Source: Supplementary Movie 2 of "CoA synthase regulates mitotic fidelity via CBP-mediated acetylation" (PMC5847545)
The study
The authors lower COASY, the enzyme that carries out the last two steps of Coenzyme A synthesis, in cultured human cells using siRNA, and test what this does to cell division and to protein acetylation.

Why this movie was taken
It is part of the live imaging used to follow individual cells over time after COASY knockdown; a companion movie shows cells given control siRNA. The cells are A549 (human lung adenocarcinoma) stably expressing histone H2B-mCherry (red), which marks the nucleus and chromatin. They were transfected with COASY siRNA for 24 h before imaging. Red fluorescence is overlaid on a grey DIC (transmitted light) image, in a single panel, taken on an incubator microscope. Images were taken every 6 min; the printed clock runs from 00:00 to 126:02, which fits minutes:seconds over 22 frames. Scale bar 10 µm.

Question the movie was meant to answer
How does a cell with reduced COASY progress through mitosis and cytokinesis, and how long does it take?

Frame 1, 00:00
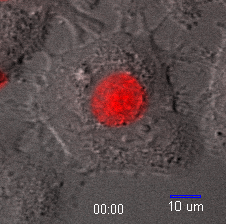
This A549 lung carcinoma cell is about to test whether it can divide normally with less COASY, the enzyme that completes Coenzyme A synthesis. CoA carries acyl groups, and as acetyl-CoA it feeds the TCA cycle, lipid synthesis and the acetylation of histones and many other proteins, so its loss could reach division by several routes. In a normal mitosis, chromosomes condense, the nuclear envelope breaks down, and spindle microtubules align the chromosomes and then separate them. An actomyosin ring next cleaves the cytoplasm, and abscission cuts the last bridge between the daughters. H2B-mCherry reports the chromatin steps, while DIC shows cell rounding and furrowing but not the spindle itself.

At this moment the cell has not entered overt mitosis. Its chromatin still fills a single round nucleus about 18 µm across with a smooth boundary, so the envelope is probably intact, and the cell remains flat and spread, with granular organelles scattered around the nucleus. H2B is uneven and faintly textured, with no clear nucleolar gaps, which could mean late G2 or early prophase, but no separate chromosomes are resolved and one frame cannot settle it. Knockdown depth in this particular cell is also not visible.

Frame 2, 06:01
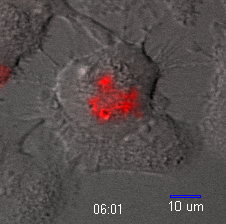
The cell has entered mitosis and is now in prometaphase, so reduced COASY has not stopped this cell from committing to division. The smooth, round nucleus has given way to irregular, dense clumps of H2B with gaps between them, and granular cytoplasm now lies where part of the nucleus was. The envelope has therefore probably broken down within this 6-minute step, giving a start time for mitosis. This favours prophase over late G2 for the first frame. Cyclin B-CDK1 normally drives this switch by disassembling lamina and pores, which lets microtubules reach kinetochores. The clumps still span about 17 µm and form no plate, so the chromosomes are not yet aligned.

The cell is also starting to round: its upper and side margins have drawn inward, leaving fine radiating strands that are probably retraction fibres. The flat granular area below it does not retract. It has a nucleolus-like body of its own and little H2B-mCherry signal, so it is probably a touching interphase neighbour rather than part of the dividing cell. Apoptotic fragmentation is a less likely explanation, since the cell shows no blebbing.

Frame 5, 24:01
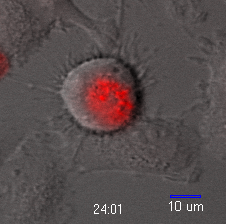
The cell remains in prometaphase, or has a metaphase plate seen face-on, 18 to 24 minutes after probable envelope breakdown. By 12:00 its scattered chromosomes had gathered into an open ring around a chromatin-poor centre. This resembles the prometaphase ring of other human cells, where chromosomes surround the forming spindle. The centre then partly filled, leaving a blotchy H2B disc about 15–17 µm across. No edge-on plate or separating chromatids appear, and blur from chromatin lifted out of focus hides the alignment. The spindle checkpoint may be holding off anaphase, but this duration alone does not show a COASY-dependent delay.

Meanwhile the cell has rounded to about 25 µm, fastest in the first 6 minutes, leaving retraction fibres all around. Adhesion loss, RhoA-driven cortical tension and osmotic pressure normally power this, making room for the spindle. The flat neighbour below stays spread outside the new round margin, which confirms that it is a separate cell.

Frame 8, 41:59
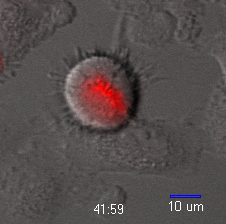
The chromosomes are now probably gathered on a metaphase plate, and the spindle appears to be tipping so that we see the plate more from its side. The in-focus H2B changes from a blotchy disc to an arc along one side by 30:01, then to a straighter band about 16 µm long and 6 µm wide. A paler H2B haze persists on one side of the band, as expected if a tilted plate continues out of focus. This favours the partly face-on view I raised earlier. In other cells, cortical dynein pulling on astral microtubules turns the spindle toward the substrate plane. Late congression could also sharpen the band, and the haze could hide unaligned chromosomes.

Sister chromatids have not visibly separated and the rounded cortex shows no furrow, so the cell remains before anaphase 36–42 minutes after probable envelope breakdown. The checkpoint may still be active. The control siRNA cell in the companion movie aligned its chromosomes and entered anaphase within 12–30 minutes, so this cell is already slower. One cell from each treatment cannot show that low COASY is the reason.

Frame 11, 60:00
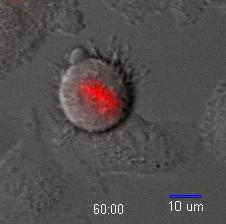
The chromosomes are still being held together on what is probably a metaphase plate turning edge-on, and the cell has not entered anaphase 54–60 minutes after probable envelope breakdown. Over these 18 minutes, the H2B haze beside the band draws in, leaving the cytoplasm there largely free of chromatin. The chromosomes become more compactly aligned rather than spreading: the band with its fringe narrows from about 11 to 8.5 µm, while its bright core stays about 5–6 µm thick and the whole plate about 15 µm long. Further spindle tipping toward the substrate plane or late congression could produce this change. Anaphase is not starting, because no gap divides the band and the cortex shows no furrow.

The spindle checkpoint may still be restraining APC/C-Cdc20, for instance because of unattached kinetochores, but neither is visible here.

A rounded, H2B-free protrusion appears by 54:01 and reaches about 5 µm by 60:00, probably a bleb where pressure has pushed membrane off a weakened cortex. One bleb does not indicate apoptosis, and the chromatin stays unfragmented. The wait is now about twice as long as the longest possible for the control cell, but whether low COASY prolongs it needs many cells.

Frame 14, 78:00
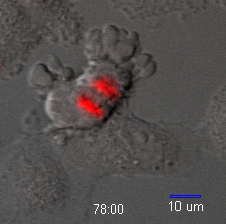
The cell has satisfied its spindle checkpoint and entered anaphase, so this COASY siRNA-treated cell can separate its sister chromatids, after a wait of 60–72 minutes from probable envelope breakdown, against 12–30 in the control cell. H2B still forms one band at 66:01 but two parallel bands by 72:02, about 6–7 µm apart, which confirms the metaphase plate. APC/C-Cdc20 normally triggers this by activating separase, which cuts cohesin. The sets are only about 8 µm apart at 78:00, so separation is slowing; the control's sets reach about 13 µm by its first anaphase frame and 15 µm one frame later. Weak spindle elongation could explain this, although tilt could shorten the apparent distance. No clear chromatin bridge is resolved.

The cortex is now being remodelled vigorously. The cell narrows between the chromosome sets to roughly 15 µm, with a notch on one side, probably an early, one-sided actomyosin furrow. Large clusters of H2B-poor blebs erupt from 72:02, mostly beyond the upper chromosome set and also beside the lower lobe. In HeLa cells, small blebs are mostly confined to the poles in anaphase and relieve pressure imbalance (PMC8065111). The control cell shows only a small patch of blebbing while its furrow cleaves it nearly evenly, so the blebbing here is far more extensive, though one pair of cells cannot tie it to low COASY. Compact, segregating chromatin argues against apoptosis.

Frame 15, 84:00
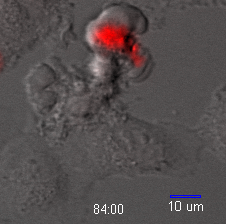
The division is losing its geometry: instead of one chromosome set entering each daughter, all the detectable H2B is now in the upper lobe and its side bulge. The chromatin has shifted roughly 17–22 µm in 6 minutes, much faster than the slowing separation seen before, so cortical contraction and cytoplasmic flow probably carried it rather than the spindle alone. The upper bleb cluster has given way to one swollen lobe, while the lower cell body has become a granular, apparently chromatin-free remnant with blebs, joined by a neck about 8 µm wide.

This neck no longer lies between the sister sets, so the notch I called an early furrow was either displaced or not a true furrow. In other cells, unequal pressure between the two halves destabilises the furrow and cytokinesis fails (PMC8065111). The broad H2B mass and smaller side piece could be sister sets seen at different angles, or merged sets plus a fragment. Apoptosis is now harder to dismiss. The control cell, at the same stage, keeps one chromosome set in each half and cleaves between them.

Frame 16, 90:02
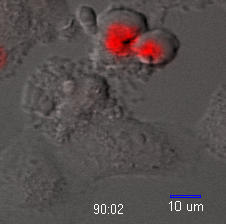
The cell now partitions its chromatin between two rounded lobes, while the cytoplasm left behind may be becoming an anucleate remnant. The side bulge has grown into a lobe about 14 µm across, and its H2B has expanded from a small, elongated piece to a mass 8–9 µm wide. The main lobe keeps a mass of 10–11 µm, so the side piece was probably not just a small fragment, as I allowed earlier. These may be the sister sets, with the cleft between them a relocated cleavage furrow, but pressure could also have squeezed chromatin into a large bleb. H2B still appears continuous through the cleft, suggesting trapped or bridging chromatin, although overlap in depth could look the same.

The thick neck to the lower body has given way to low, granular material, probably thinned or pulled apart; full separation cannot be judged. Actomyosin contractility seems to be cutting in more than one place. The H2B masses are not shrunken, dense beads, so apoptosis is not established.

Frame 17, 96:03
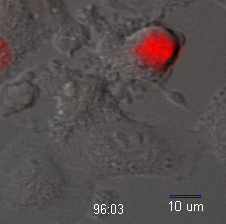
The cell is failing to keep its chromatin in two compartments: the cleft between the lobes has gone, and all the detectable H2B now lies in the former side lobe. That lobe has stayed almost in place while the main lobe has collapsed into low, granular material, so the main chromatin mass has moved roughly 11 µm across the neck. Contraction of the main lobe probably squeezed its contents through, repeating the earlier shuttling. The single H2B mass, about 13 by 11 µm, covers only about three quarters of the combined area of the previous two. Sister sets gathered together and partly stacked or more tightly packed would give this; the pictures do not show that any chromatin was lost.

The cleft was therefore not a productive cleavage furrow, as I suggested. Regression would leave both genomes in one cell, potentially binucleate or tetraploid.

H2B-poor cytoplasm still bulges around: a rounded body near the lower remnant, either a large bleb or a shed piece, and a thin, swollen strand beside the chromatin-rich lobe. Without chromatin beading, apoptosis remains unproven, 24–30 minutes after anaphase onset.

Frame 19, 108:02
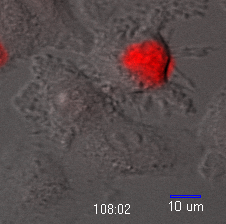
The cell is leaving mitosis and beginning to spread again, with nearly all its detectable H2B in one compartment, so cytokinesis appears to be failing. Blebs swell around the chromatin-rich lobe at 102:00, including a beaded chain from the earlier strand, but subside by 108:02 into a low, granular margin with thin projections. Falling cortical contractility and renewed adhesion probably drive this. The lower cytoplasm does the same: a rounded bleb stands at its edge at 102:00 and has flattened by 108:02.

The H2B mass grows to roughly 17 by 15 µm and becomes mottled and notched, suggesting chromatin decondensation and a lobed nucleus or two touching nuclei, both compatible with a tetraploid genome. Flattening could also widen it, and the envelope is not visible.

The spreading lower body shows only a faint central haze, far below a nucleus. Its signal above background is about three times the interphase neighbour's, as expected if it holds some cytoplasmic H2B-mCherry from the mitotic cell, though autofluorescence could add to it. It is therefore probably this cell's own nearly anucleate remnant. Recovery argues against apoptosis.

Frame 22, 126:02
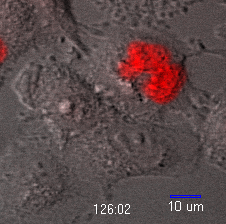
The cell has left mitosis with all its clearly detectable chromatin in one compartment, 54–60 minutes after anaphase onset, so it has not produced two nucleated daughters. The control cell had two separate, smooth oval nuclei by 30–36 minutes after its own anaphase onset. The H2B mass here widens to about 22 by 20 µm, and the shallow notch deepens from 120:03 into a cleft facing the central cytoplasm, leaving a broad bridge between two main lobes. It covers about 236 µm², slightly more than the 218 µm² nucleus that entered mitosis, whereas each control daughter nucleus covers less than half of its mother's. That fits both sister sets decondensing together, inside one lobed nucleus or two nuclei pressed together, although flattening also enlarges nuclei. In other cells, envelopes re-forming around gathered sister sets, or microtubules near the centrosomes indenting the nucleus, give such shapes.

The cell meanwhile flattens beyond its chromatin and loses most of its thin projections, as falling cortical tension and new adhesions would allow. The lower body also persists as a spread cytoplast. Its small, faint central spot is granular, like one beside the nucleus before mitosis, so it is probably an organelle cluster rather than chromatin. An anucleate daughter remains possible, but abscission cannot be judged.

Continued spreading further weakens apoptosis. Against the control cell, the 60–72 minute wait, blebbing and failed partition are all abnormal, but more cells are needed to show that low COASY caused them.

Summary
To divide, a cell must align and separate its chromosomes while its actomyosin cortex cleaves the cytoplasm between the two sets. This COASY siRNA-treated cell completed the chromosome steps but not the partition. It entered mitosis between 00:00 and 06:01, when H2B condensed and the nuclear envelope probably broke down. It then rounded up and gathered its chromosomes on a probable metaphase plate, seen from its side from 41:59 and narrowing until 66:01. Sister sets separated between 66:01 and 72:02, so checkpoint release probably took 60–72 minutes. As they parted, the cortex blebbed heavily (72:02–78:00). By 84:00 the chromatin had been swept to one side, probably by cortical contraction and cytoplasmic flow. Two chromatin-containing lobes appeared at 90:02, but by 96:03 the cleft had gone and one compartment held all the detectable H2B. The cell began spreading again by 108:02, and its chromatin decondensed. At 126:02 it held one large, deeply clefted nucleus or two touching nuclei, as large as the nucleus that entered mitosis, beside a nearly chromatin-free cytoplast.

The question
The movie answers the question for one cell. It entered mitosis, reached anaphase after 60–72 minutes (00:00 to 72:02) and separated its sisters (72:02–78:00). Its attempt at cytokinesis collapsed between 84:00 and 96:03, and 54–60 minutes after anaphase onset it had not formed two nucleated daughters (126:02). The control siRNA cell in the companion movie reached anaphase in 12–30 minutes, cleaved between its chromosome sets and had two separate nuclei by 30–36 minutes after anaphase onset. This cell was therefore both slower and unable to partition its chromatin. Less certain is whether it is binucleate, has one tetraploid nucleus or has cut off an anucleate daughter, because neither the nuclear envelope nor any bridge can be judged. One cell per treatment, without a measure of knockdown, cannot show that low COASY caused the failure or lengthened mitosis.

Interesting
First, blebbing and chromatin shuttling (72:02–96:03) suggest that contractility or pressure was unbalanced across the cell; the control showed only a small patch of blebbing. The displacement is clear, but the mechanism is a guess. In HeLa cells, anillin that cannot be phosphorylated at a key site gives oscillating furrows and single cells with two nuclei (PMC5230765), so a similar end point can arise from a furrow defect. Live myosin II, anillin and active-RhoA reporters could locate the imbalance, and siRNA-resistant COASY or added CoA precursors downstream of the block could test the link.

Second, the sister sets were only about 8 µm apart at 78:00, against about 15 µm in the control 6–12 minutes after anaphase onset. Spindle elongation may have been weak, leaving poor central-spindle signals for the furrow. The difference is clear in these two cells, but I have low confidence in the cause because tilt shortens apparent distance. Three-dimensional imaging at shorter intervals with tubulin, centrosome and PRC1 labels would test it.

Third, the final nucleus folds around a granular cytoplasmic pocket, perhaps where microtubules near clustered centrosomes indent it, while a cytoplast persists nearby. The shape is certain, its origin is not. Lamin and centrin labels would count nuclei and centrosomes, DNA staining would test the cytoplast, and longer tracking with a p53/p21 reporter would show whether the cell arrests.

